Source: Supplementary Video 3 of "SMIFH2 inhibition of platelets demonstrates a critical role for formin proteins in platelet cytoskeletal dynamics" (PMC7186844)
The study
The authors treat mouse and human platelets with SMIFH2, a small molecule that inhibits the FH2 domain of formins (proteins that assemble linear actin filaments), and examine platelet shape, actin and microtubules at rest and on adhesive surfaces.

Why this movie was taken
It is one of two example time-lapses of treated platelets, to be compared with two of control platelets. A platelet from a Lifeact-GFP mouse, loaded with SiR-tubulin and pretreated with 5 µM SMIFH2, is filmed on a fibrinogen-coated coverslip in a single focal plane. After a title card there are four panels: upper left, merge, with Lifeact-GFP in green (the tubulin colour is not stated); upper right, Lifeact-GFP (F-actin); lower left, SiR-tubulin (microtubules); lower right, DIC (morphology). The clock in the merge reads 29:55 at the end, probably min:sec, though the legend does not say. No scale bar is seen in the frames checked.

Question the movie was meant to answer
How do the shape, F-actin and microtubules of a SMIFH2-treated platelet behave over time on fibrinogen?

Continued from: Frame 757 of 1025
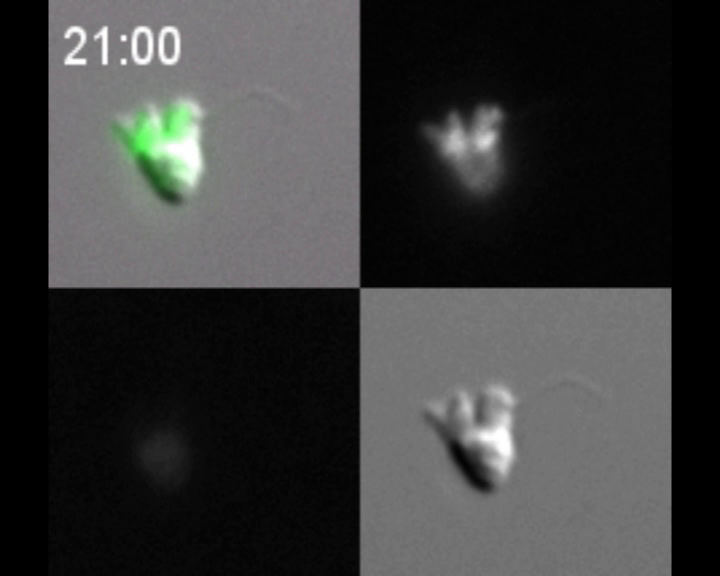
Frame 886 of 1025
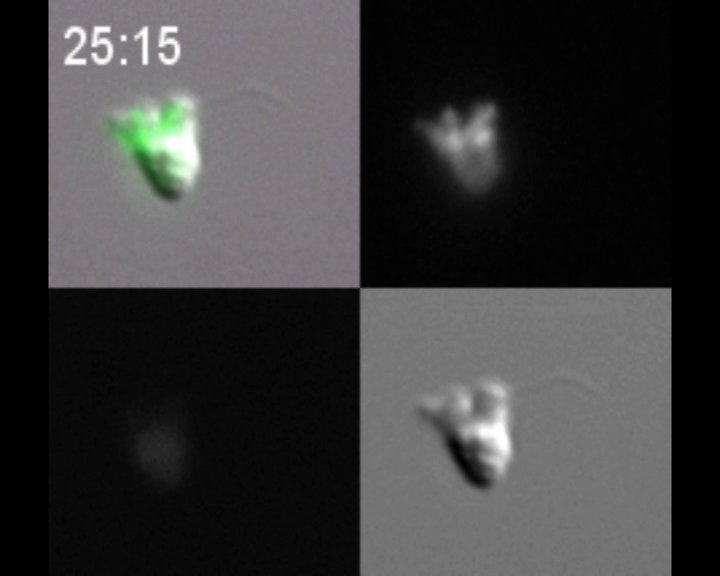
The platelet has settled into a slow, nearly stable three-armed form. All three projections keep their positions and approximate reach for over four minutes, so the finger that rose beside the first arm has stalled rather than continuing to grow. Lifeact-GFP foci persist at the base of the second arm and at the shared base of the other two. Their balance wavers: the second arm's focus is up to about a fifth brighter at 22:10, the two are equal near 23:40, and the second leads again by 25:15. F-actin at the bases is therefore probably maintained with continuing small exchanges, although focus could contribute and filament turnover cannot be measured here.

The remaining changes are small. F-actin in the outer second arm narrows from a blunt lobe to a finger, and by 25:15 the new finger looks blunter, with a shallower notch separating it from the first arm. Cytoplasm may be filling between them, or the finger may be shortening slightly, but focus could do the same.

No sheet of lamellipodium links the arms, and the body remains thick and rounded. Local protrusion therefore still has not become spreading in this SMIFH2-treated platelet. The tail persists in DIC, while the faint SiR-tubulin glow leaves the marginal band unreadable.

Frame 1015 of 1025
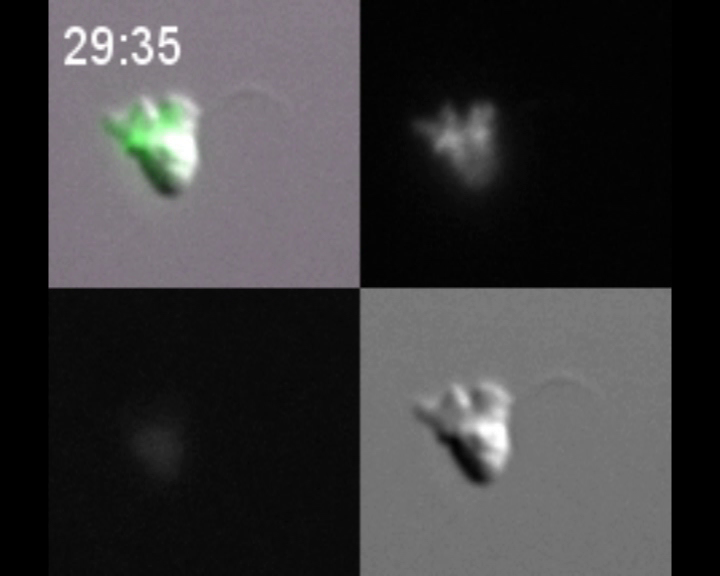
The platelet keeps its three-armed form to the end, while the F-actin balance between its arm bases continues to fluctuate. The second arm's Lifeact-GFP focus leads at 26:00, softens until the one shared by the first arm and the finger is slightly brighter around 28:30, and by 29:35 the two are about equal, with short branches running from the shared focus into the first arm and finger. The swing is similar to earlier ones, so it is better read as ordinary wavering of two persistent actin-rich bases than as a lasting transfer. Filament turnover or pulling by myosin II could produce it; slight tilt could too.

The finger is narrow and distinct in DIC at 29:35, which weakens my suggestion that it was shortening or merging with the first arm. The arms hold their reach and the body stays thick, so adhesion, protrusion and actin remodelling have continued for nearly 30 minutes without lamellipodial spreading. The control movies show thin filopodia on every attached platelet and broad sheets on two of four, and the other SMIFH2 movie shows stubby arms without sheets, so the phenotype here is consistent with the treatment. The tail persists, but SiR-tubulin is now too faint to show what became of the marginal band.

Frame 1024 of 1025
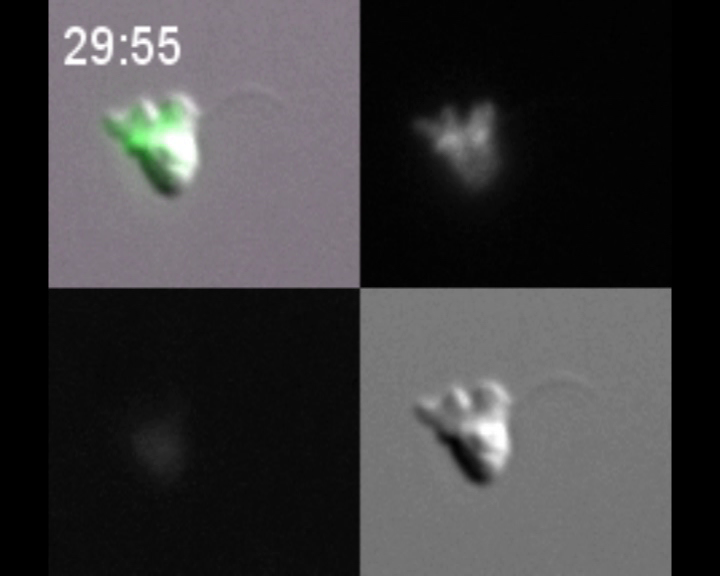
The platelet does not visibly change over these last 20 seconds: the three arms, the thick body and the Lifeact-GFP foci at the arm bases keep their form, with brightness differences no larger than flicker. Only the tail's faint arc wavers between time points in DIC, consistent with a flexible extension largely free of the fibrinogen while the arms probably hold the cell.

Over the half hour, this SMIFH2-treated platelet attached, built and remodelled local F-actin protrusions, but never formed a lamellipodium. Actin assembly therefore continued, through Arp2/3 or formin activity left at 5 µM, without becoming coordinated spreading. The marginal band was visible as a bar and then a closed, unfolded ring for roughly the first nine minutes, so early protrusion did not require its disassembly; its later fate is hidden by the faded SiR-tubulin signal. Control platelets instead made thin filopodia, spread into sheets in two of four cases and folded or shrank their bands. Their contrast with this platelet supports a drug effect on spreading, but a few cells cannot separate formin inhibition from off-target effects or explain the tail.

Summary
A platelet meeting fibrinogen binds it through integrin αIIbβ3, which in other work triggers actin assembly by Arp2/3 and formins while the microtubule marginal band reorganises. This SMIFH2-treated mouse platelet drifted in at about 00:05–00:10 and caught by 00:20, already rounded and carrying a long tail with proximal microtubules. Its marginal band was present at landing and probably tilted edge-on by 00:50. F-actin gathered at one edge from 00:50 to 01:25 and became a short protrusion by 02:20, which extended actively from about 04:00. A second protrusion emerged by 05:30 and enlarged from 07:50, while the body slid away from both tips between about 04:30 and 06:50. The marginal band reappeared as a closed, unfolded ring by about 06:50, kept its oval form until about 09:10, then lost its outline, with a last rim spot gone by about 14:30. F-actin moved outward from the first arm's base between 13:30 and 15:40. That base focus weakened but persisted, sharpened by 18:10, and a third, finger-like protrusion, first a bump at about 17:20, was distinct by 21:00. The platelet then held a nearly stable three-armed form until 29:55, with a thick body and no lamellipodium.

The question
With the control movies for comparison, the movie largely answers it for shape and F-actin: this platelet adheres and builds stubby, actin-rich arms with wavering foci at their bases, but does not spread (frames 229–400, 757 and 1024). All four attached control platelets made several thin filopodia; two spread into broad sheets within about five minutes, while the other two spread less. Platelets in the other SMIFH2 movie also made stubby arms and no sheets. A later paper from formin researchers likewise reports that SMIFH2 abolished platelet spreading and increased microtubule coiling (PMC8635707).

Microtubules are answered only for early times. The band arrives as a small ring, about 0.6 of the body's length, and persists as a bar, arch or ring without folding or visibly entering the arms until about 09:10 (frames 151–400). Control platelets fold or shrink their bands, which fade but stay outlined. Here the signal fades smoothly to a body-wide glow (frames 514–1024); bleaching, defocus and microtubule loss remain possible. Few cells, and off-target effects, limit the conclusion: SMIFH2 inhibits formins with IC50 values of about 5–15 µM, so inhibition may be partial at 5 µM, and it also inhibits several myosins, non-muscle myosin 2A only near 50 µM in vitro (PMC8121067).

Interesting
1. The platelet arrives with a microtubule-containing tail that persists in DIC for 30 minutes. It could be a proplatelet-like remnant or a preparation effect. The two lasting platelets in the other SMIFH2 movie have no comparable tail, and a long extension on one control platelet shows Lifeact-GFP but no visible SiR-tubulin, so a general drug effect is unlikely but untested. Counting tails in suspended, fixed platelets with and without SMIFH2, stained for tubulin, would test this.

2. F-actin at the first arm's base loosens while the tip brightens, then the base sharpens again as a third protrusion forms beside it. This could mark a persistent assembly zone that feeds different sites in turn, perhaps an actin nodule. I am confident of the opposite base and tip changes, but not of the mechanism. Faster three-dimensional imaging with an Arp2/3 marker, plus CK666 (an Arp2/3 inhibitor) or a specific myosin II inhibitor, would help.

3. All three arms arise on one side, while the opposite body margin stays smooth. The tilted platelet may touch fibrinogen along only one edge, restricting integrin signalling there. The asymmetry is clear; the explanation is a guess. Interference reflection or TIRF microscopy combined with z-stacks could map contact against protrusion.

